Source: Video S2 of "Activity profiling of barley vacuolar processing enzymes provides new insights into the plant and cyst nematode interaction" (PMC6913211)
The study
The authors examine vacuolar processing enzymes (legumains) of barley during infection by the cereal cyst nematode Heterodera filipjevi. Because such enzymes can take part in making cyclotides (cyclic plant peptides), they also apply a cyclotide, kalata B1, to free nematodes and observe them under the microscope.

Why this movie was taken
It is one of a set comparing juveniles suspended in different liquids (barley root extract, kalata B1, sterile water). Here a pre-parasitic second-stage juvenile is in a water drop with 250 µg/ml synthetic kalata B1, filmed after 5 min exposure at room temperature. It is transmitted-light microscopy of an unlabelled animal, with no fluorescent marker; colours carry no reporter meaning. Single panel with black side bars, showing the front part of one animal; the stylet is the hollow mouth spear used to pierce root cells. Many frames are repeats. No clock or scale bar is visible in the frames seen; frame interval is not stated.

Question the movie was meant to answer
What does the juvenile do, if anything, with its head, stylet and body shortly after being placed in kalata B1?

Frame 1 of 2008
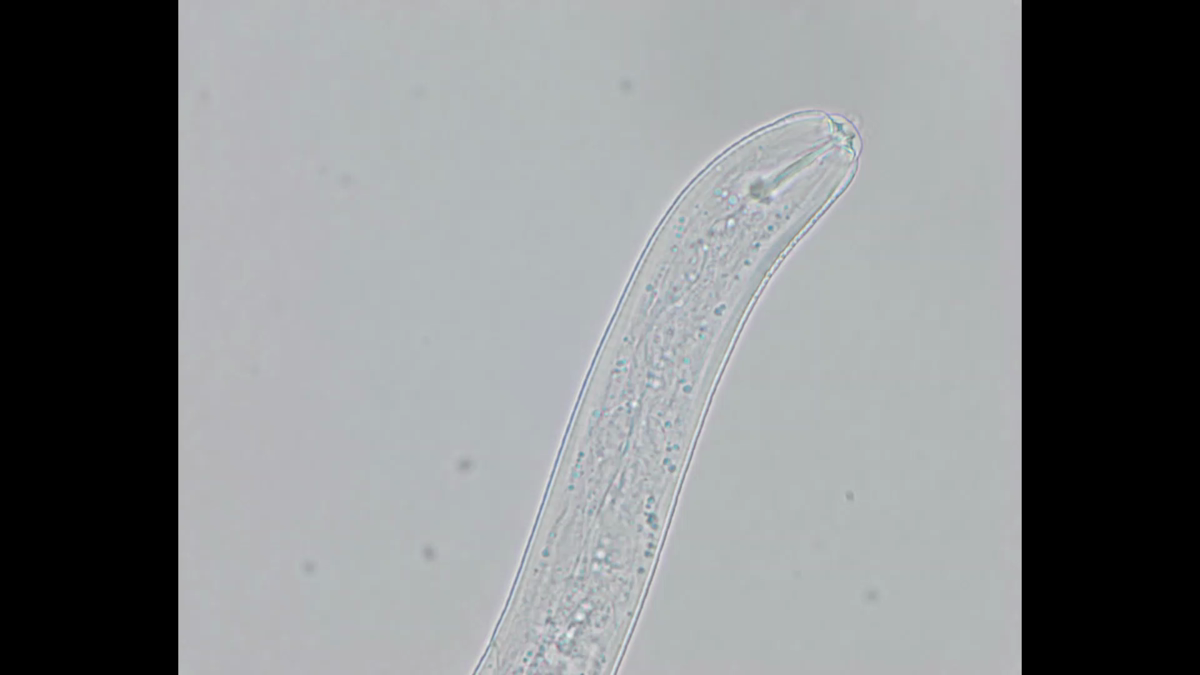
This juvenile is a non-feeding, infective stage that must find a root and cut into it using stored reserves. Its tool is the stylet, a hollow cuticular spear with basal knobs. In plant-parasitic nematodes generally, protractor muscles run from these knobs to the stiff head framework; their contraction drives the tip out through the lips, and elastic recoil draws it back. Body-wall muscles work against the pressurised fluid inside a flexible cuticle, so shortening one side bends the animal.

Kalata B1 tests whether a plant peptide disturbs this machinery. In other work, cyclotides bind phosphatidylethanolamine-rich membranes and can permeabilise them, and some harm nematodes. Exposed sensory endings in the head, or tissues reached through body openings, are plausible first targets, but that is a guess.

About five minutes into exposure, the stylet appears retracted: its knobs lie well behind the framework and no tip projects beyond the lips. The head is bent to one side in a smooth curve, the cuticle is unbroken and the body looks full, so turgor seems intact. Refractile droplets, probably lipid reserves, fill the tissue without obvious large vacuoles. One frame cannot say whether the bend is active or a held posture; movement will have to show that.

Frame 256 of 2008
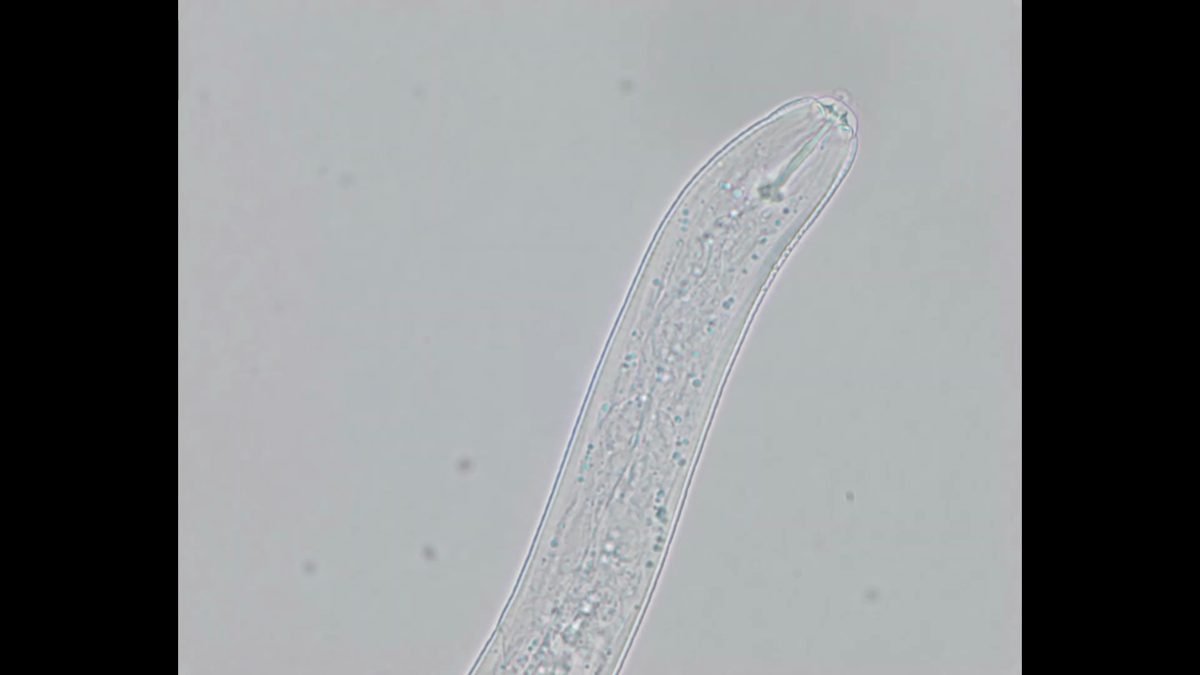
The juvenile can still move both its head and its stylet. The head slowly unbends, turning about 14 degrees back toward the line of the body, so the bend of the first frame is not rigidly fixed. Most of the turn comes in the second half of the interval; near the end the trunk also begins to slip forward and sideways by a few hundredths of a body width.

Meanwhile the stylet makes three small strokes. Each time the knobs and shaft slide quickly toward the lips by roughly 5 to 8 per cent of the knob-to-framework distance, then drift back more slowly, while the lips and nearby droplets do not share the shift. This is what a brief protractor contraction followed by elastic return would produce. The tip does not pass the lips, so these are incomplete thrusts.

Muscle on the outer side of the bend probably shortens; a slight unevenness now appears in the cuticle there, just behind the lips. Relaxation of the inner side, with the pressurised body springing back, could also unbend the head. The full outline argues against gross turgor loss. Without the water control, neither the slowness nor the strokes can be assigned to kalata B1.

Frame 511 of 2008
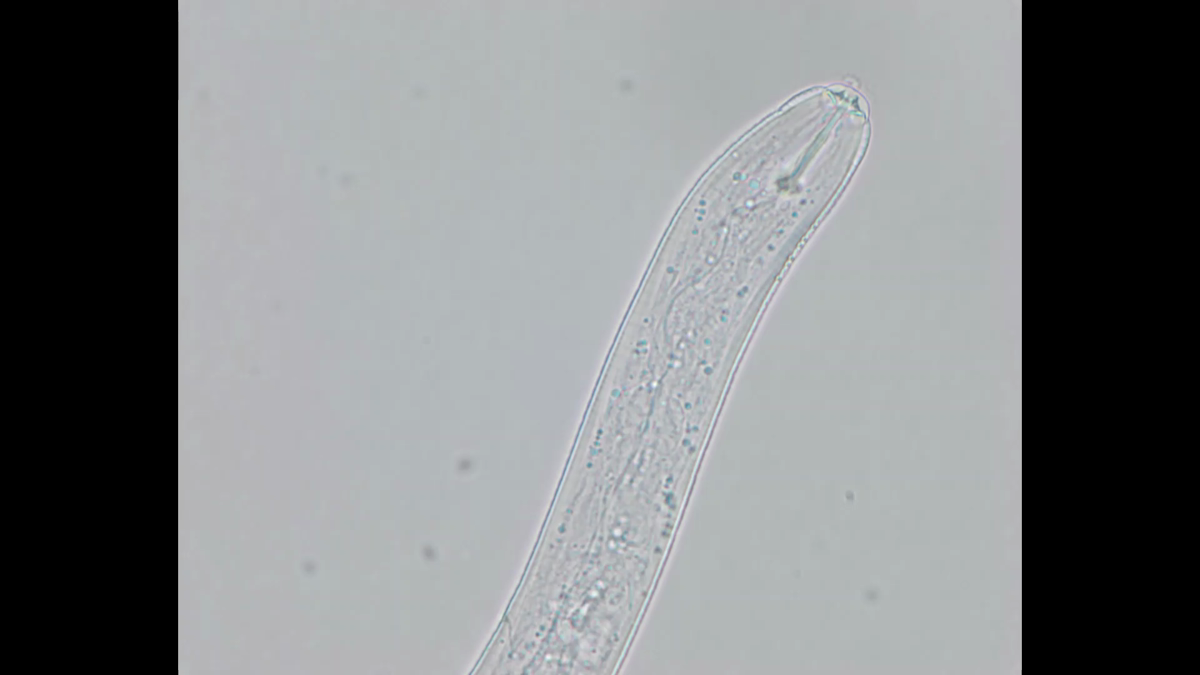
The juvenile finishes its unbending with one small forward slip, then keeps its body nearly quiet while its stylet goes on working. Early in the interval the lips, stylet and trunk droplets all advance by roughly a tenth to a fifth of a body width. Muscle behind the visible region could push the body forward, elastic release of stored bending could do it, and stage movement cannot be excluded because nothing in the view gives a fixed reference in the water. Afterwards the trunk stays put and the head straightens only slightly.

The stylet makes four more small strokes, three close together and one after a longer rest. Knobs and shaft again jump forward and ease back by about 5 to 7 per cent of their distance from the framework, and no tip emerges. The protractors are therefore probably contracting even while the body wall is quiet, so this quiet spell is not paralysis.

A small clear blob moves with the lips, but it is too rounded and off-axis to be an emerging tip, and its origin is unknown. A winding line behind the knobs, probably the pharyngeal lumen, becomes clearer as focus shifts, so it is not new structure. Cuticle and droplets show no obvious damage.

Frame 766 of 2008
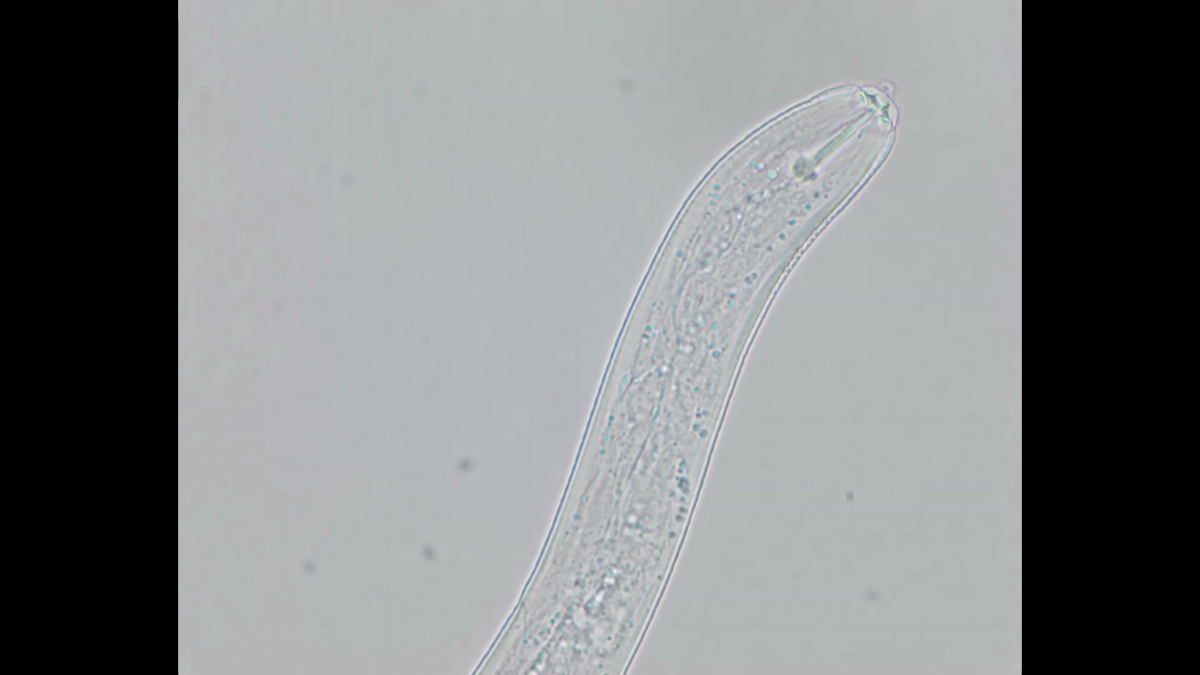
The juvenile now reverses its head bend, so the body's near-quiet spell was a pause rather than lasting paralysis. After a brief lull the visible body shifts forward and slightly toward the inner side, by roughly a seventh of its width, carrying head and trunk droplets together; such a joint shift could be a slip of the animal or of the stage. The head then bends progressively toward its original side, turning about 14 degrees.

Bending one way and back suggests that opposing body-wall muscles can still take turns shortening, although elastic recoil may contribute. The slight cuticle unevenness behind the lips on the outer side smooths as that side lengthens again, so it was more likely a compression fold than damage. Fine beading on the inner side probably shows cuticle rings seen edge-on.

The stylet strokes five times, before, during and after the body shift. The knobs and shaft dart toward the lips by about 4 to 7 per cent of their distance from the framework and relax back more slowly, with the tip still inside the head. Locomotor muscle and stylet protractors therefore both appear active, and the strokes do not depend on the body being still.

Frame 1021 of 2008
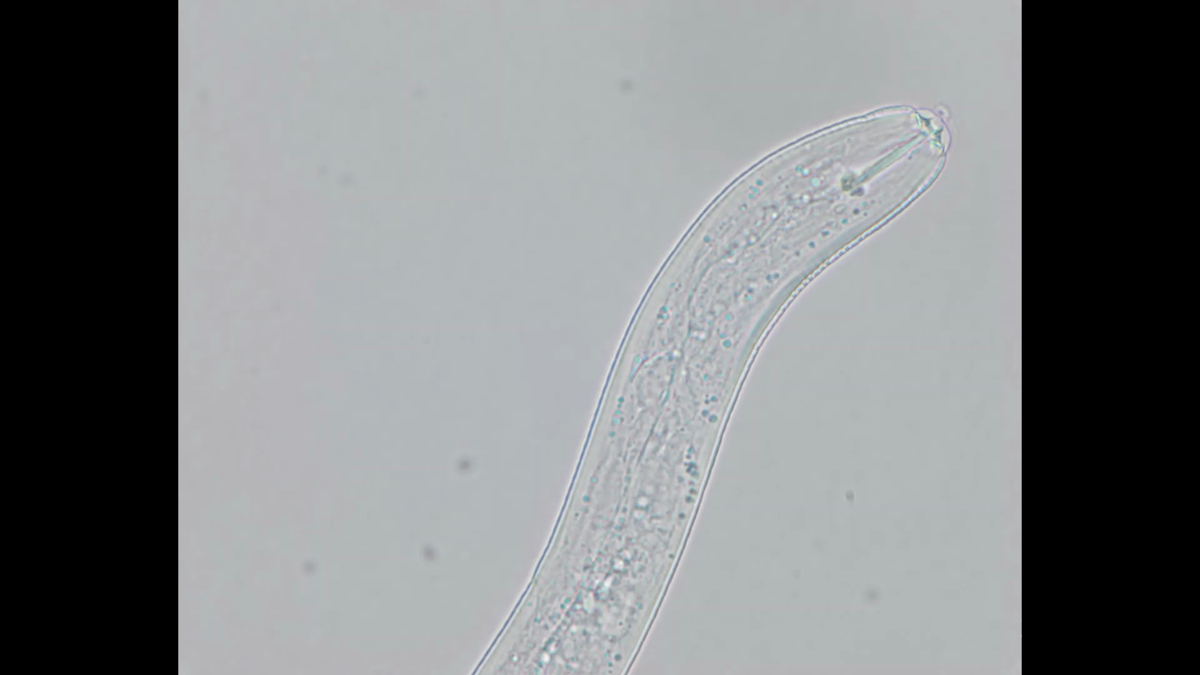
The juvenile deepens its head bend, makes another brief forward step and then goes quiet, continuing an intermittent pattern. At first the head turns about 7 degrees further while droplets along the trunk barely move, so the bending is local, probably from sustained shortening of inner-side muscle. The whole visible body then shifts forward by about a seventh of its width, carrying head, droplets and pharyngeal tissue together. After that it holds the curve almost unchanged.

This is another forward slip after a lull. Thrust may arrive in pulses from muscle behind the view, though release of stored elastic strain against a sticky surface, or a small stage movement, could produce the same step.

The stylet rests at first, then makes four small strokes once the bend is nearly complete. Each carries knobs and shaft forward by about 5 to 7 per cent of their distance from the framework and is followed by a slower return; no tip emerges. The later strokes occur while the body is quiet, so protractor activity continues without locomotion.

Cuticle beading becomes clearer along the inner side of the bend, as expected if the rings crowd there. The outline stays full, and droplets show no obvious swelling or leakage.

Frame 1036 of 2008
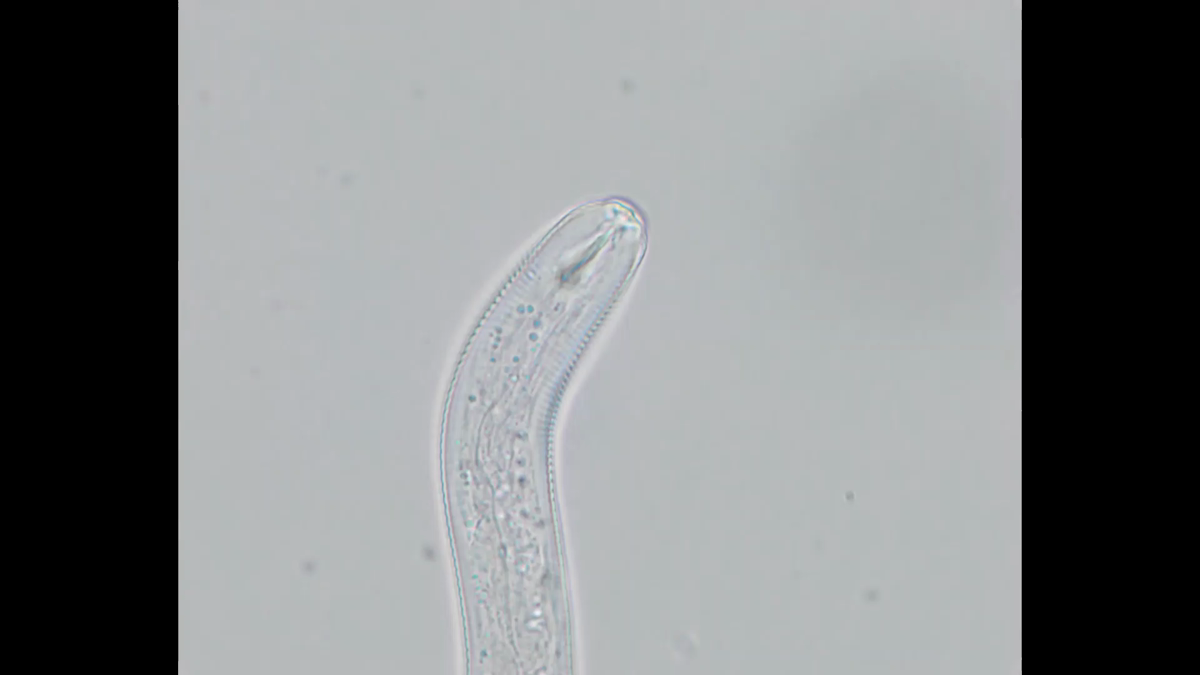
The juvenile holds its curve while its stylet eases back from its latest small stroke, and then the record jumps: the front end lies in a new posture, with the lips roughly two and a half body widths from where they were. No intermediate position is seen, and the background shading changes in the same step, so this is almost certainly a break in the recording rather than a rapid reversal. No movement or speed should be inferred from it.

The animal is probably the same one. A droplet pair and a short chain of droplets near the outer flank, behind the knobs, resemble those seen before, and the front end still curves toward the same side. The match is suggestive rather than certain.

Cuticle rings now stand out on both flanks and crowd along the inner bend, as compression there would produce; a focal plane nearer the surface, or body roll, probably adds to their visibility and to an outline about 17 per cent narrower. The stylet appears shorter and blurred, consistent with tilt; no tip emerges. The clear blob is no longer visible at the lips, but the break leaves its loss unexplained.

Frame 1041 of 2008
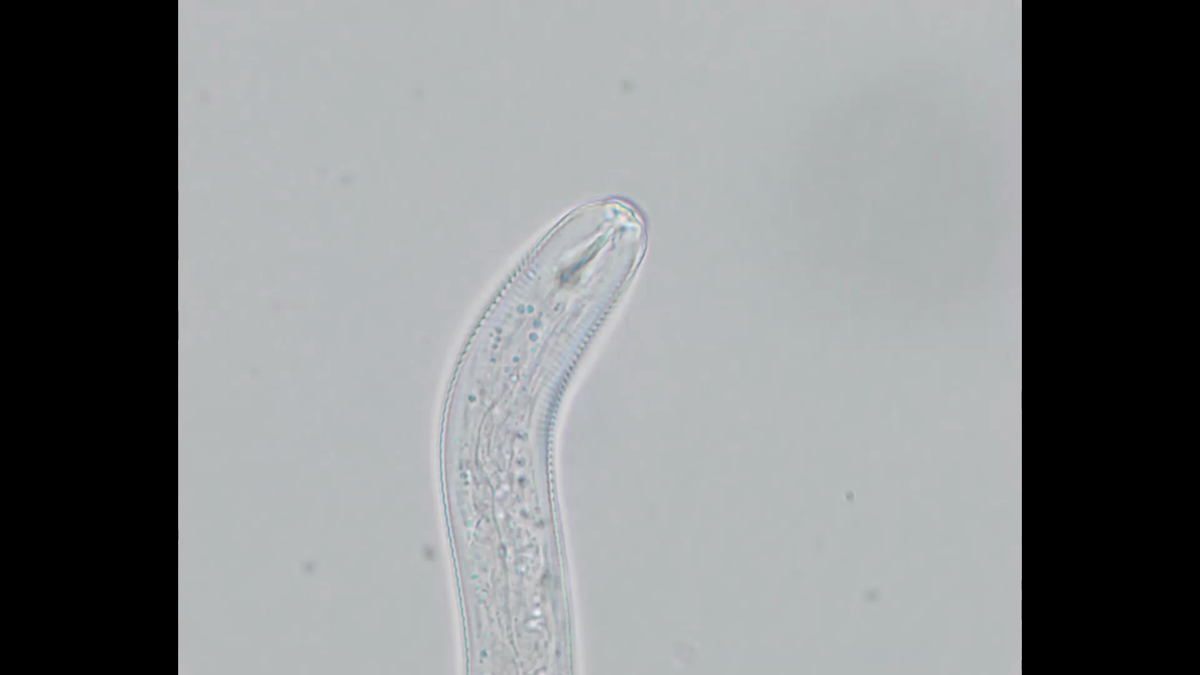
The juvenile holds its new posture without visible change: the lips, stylet knobs, bend and trunk droplets all keep their positions. With only five frames this may be a very short time, so the stillness says nothing about paralysis.

The curve doesn't spring back, so inner-side muscle is probably still holding tension, or the pressurised body is resting in balance with its cuticle. Since the break in the recording hides how the animal arrived, this rest cannot be read as the end of a movement.

The stylet stays retracted, with no stroke in these few frames. The earlier strokes were separated by rests longer than this, so their absence here does not mean the protractors have stopped.

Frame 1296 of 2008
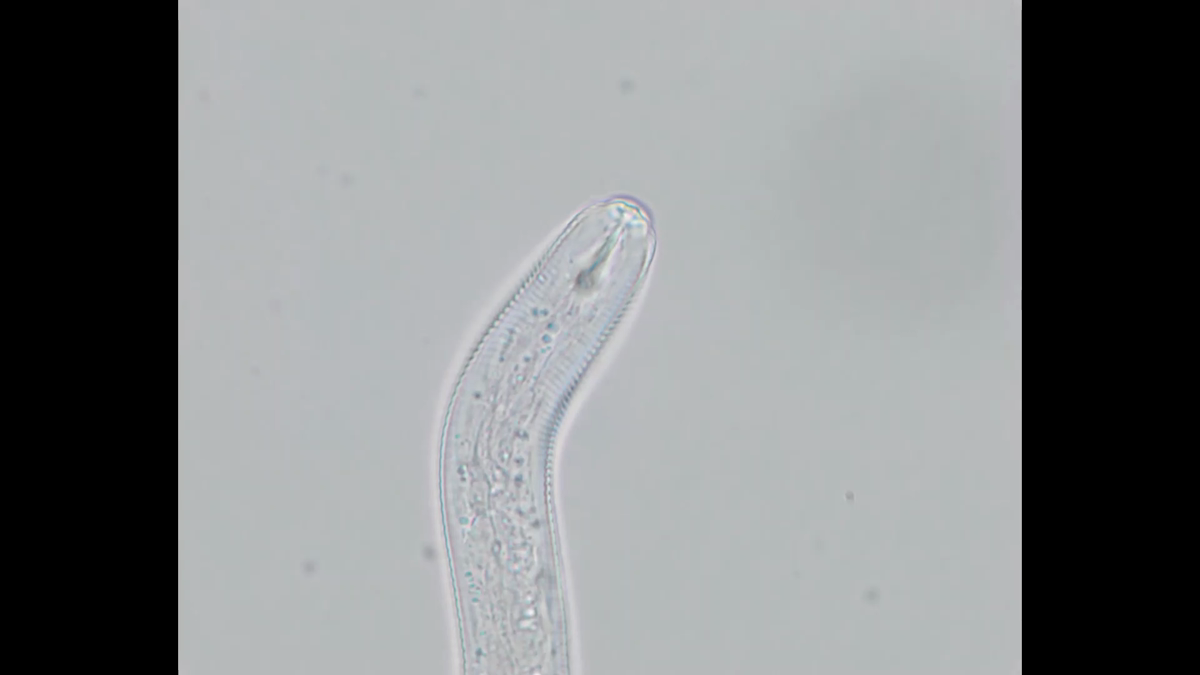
The juvenile resumes slow head bending, so the stillness in the new posture was another pause. After a brief lull the head curls further toward the inner side, moving the lips by roughly a quarter of a body width, then holds. Late in the interval it lifts most of the way back. Trunk droplets barely move along the axis, so inner-side muscle near the head probably tightens and then relaxes, without forward propulsion.

During that lift the stylet turns about 14 degrees and the outline of the head turns nearly as much, while the neck behind the knobs turns less and the knobs themselves hardly move. The stylet therefore rides with the stiff head framework, and the flexible hinge lies around the level of the knobs. A separate pivot of the spear is not needed to explain the turn, although slight body roll cannot be excluded.

The stylet also resumes small strokes: five, with a sixth starting at the end. Knobs and shaft slide forward by about 3 to 6 per cent of their distance from the framework and settle back, both during the curl and while the head is held. No tip emerges. Protractors and body-wall muscle thus still appear active; the outline remains full and the cuticle intact.

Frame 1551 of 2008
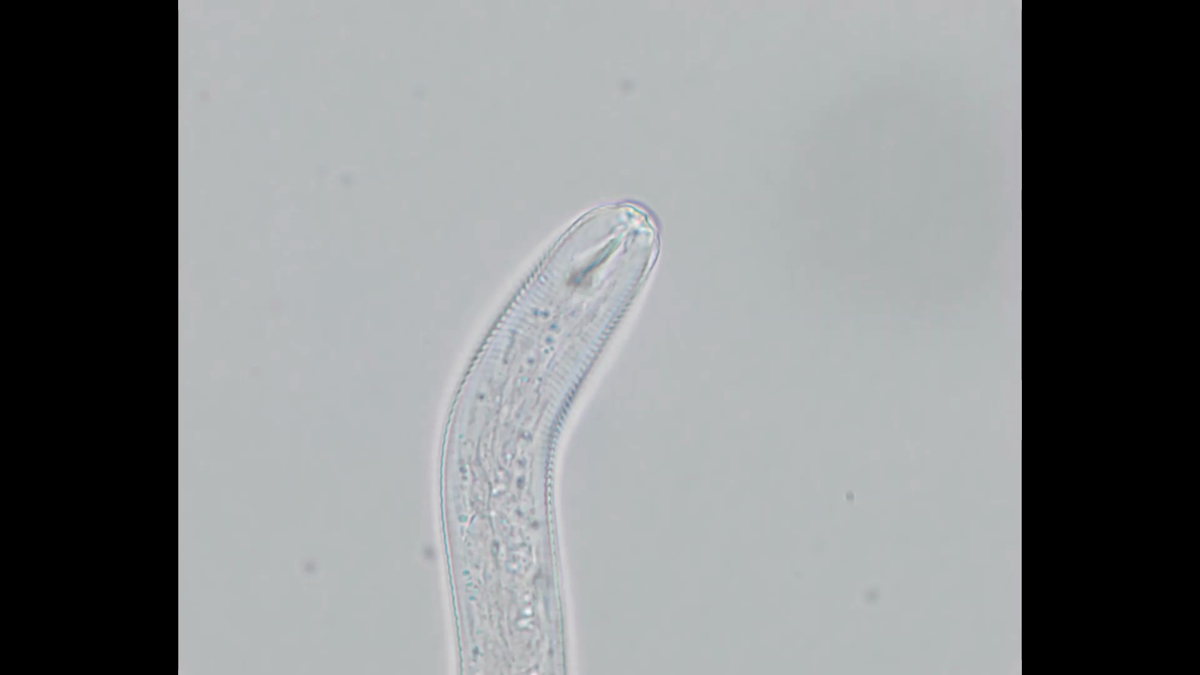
The juvenile makes another small, slow bending cycle, so head-moving muscle is still responsive in kalata B1. The lift seen at the end of the last interval continues slightly, then the head curls back toward the inner side until the lips lie roughly a tenth of a body width beyond where they began. Trunk droplets hardly move, so the bend is local, probably renewed inner-side shortening, with no propulsion. A drifting particle sweeps past the head early on and shows some flow in the drop, but the lips shift only by a few hundredths of a body width as it passes, and the curl follows as it leaves. Passive pushing is therefore less likely.

The stylet reverses its earlier turn by about 10 to 12 degrees, and the head outline follows it to within a few degrees, so the spear again turns mainly with the head framework.

The stylet keeps making small strokes, five new ones in this interval. Each is a quick forward slide of the knobs and shaft by about 4 to 6 per cent of their distance from the framework and a slower return, with the tip still behind the lips. The strokes occur while the lips turn only slowly, so they are not a by-product of the bend. The outline stays full and the cuticle unbroken.

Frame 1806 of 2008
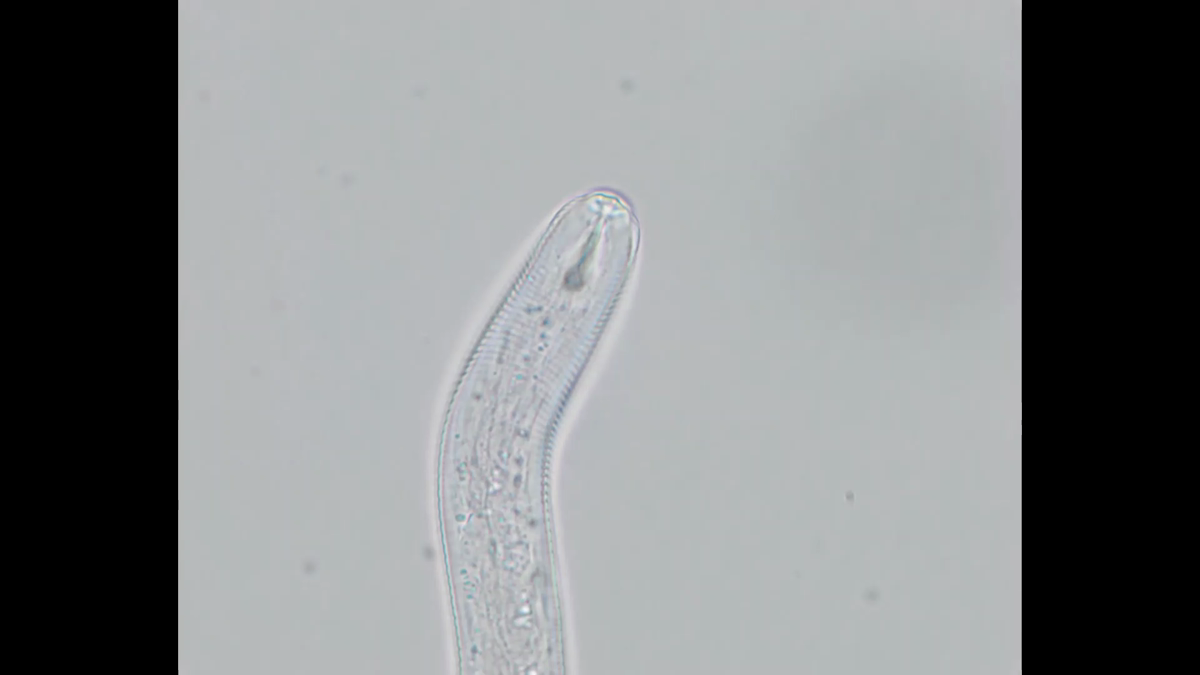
The juvenile pauses its bending, then lifts its head again, so after this lull it still reverses the bend in kalata B1. It holds the curl almost unchanged for most of the interval, deepening it slightly at first. Late on, the lips begin to rise and then swing toward the outer side by roughly a quarter of a body width. The trunk barely shifts, so the unbending is again confined to the front end. Relaxing inner-side muscle could let the pressurised body spring back, or outer-side muscle could pull; the movement alone cannot separate these.

From its most curled position the stylet turns about 20 degrees, the head outline about 17 and the neck only about 10. The knobs and nearby droplets shift slightly outward together while the tip is carried across with the lips. This again fits a head framework and stylet turning as one on a flexible neck, with little separate pivoting of the spear.

The held head is not idle inside. The stylet makes six small strokes at fairly even spacing, most of them while the lips stay in place. Knobs and shaft advance by about 3 to 6 per cent of their distance from the framework, and no tip emerges. The protractors thus probably fire repeatedly while body-wall muscle holds its posture.

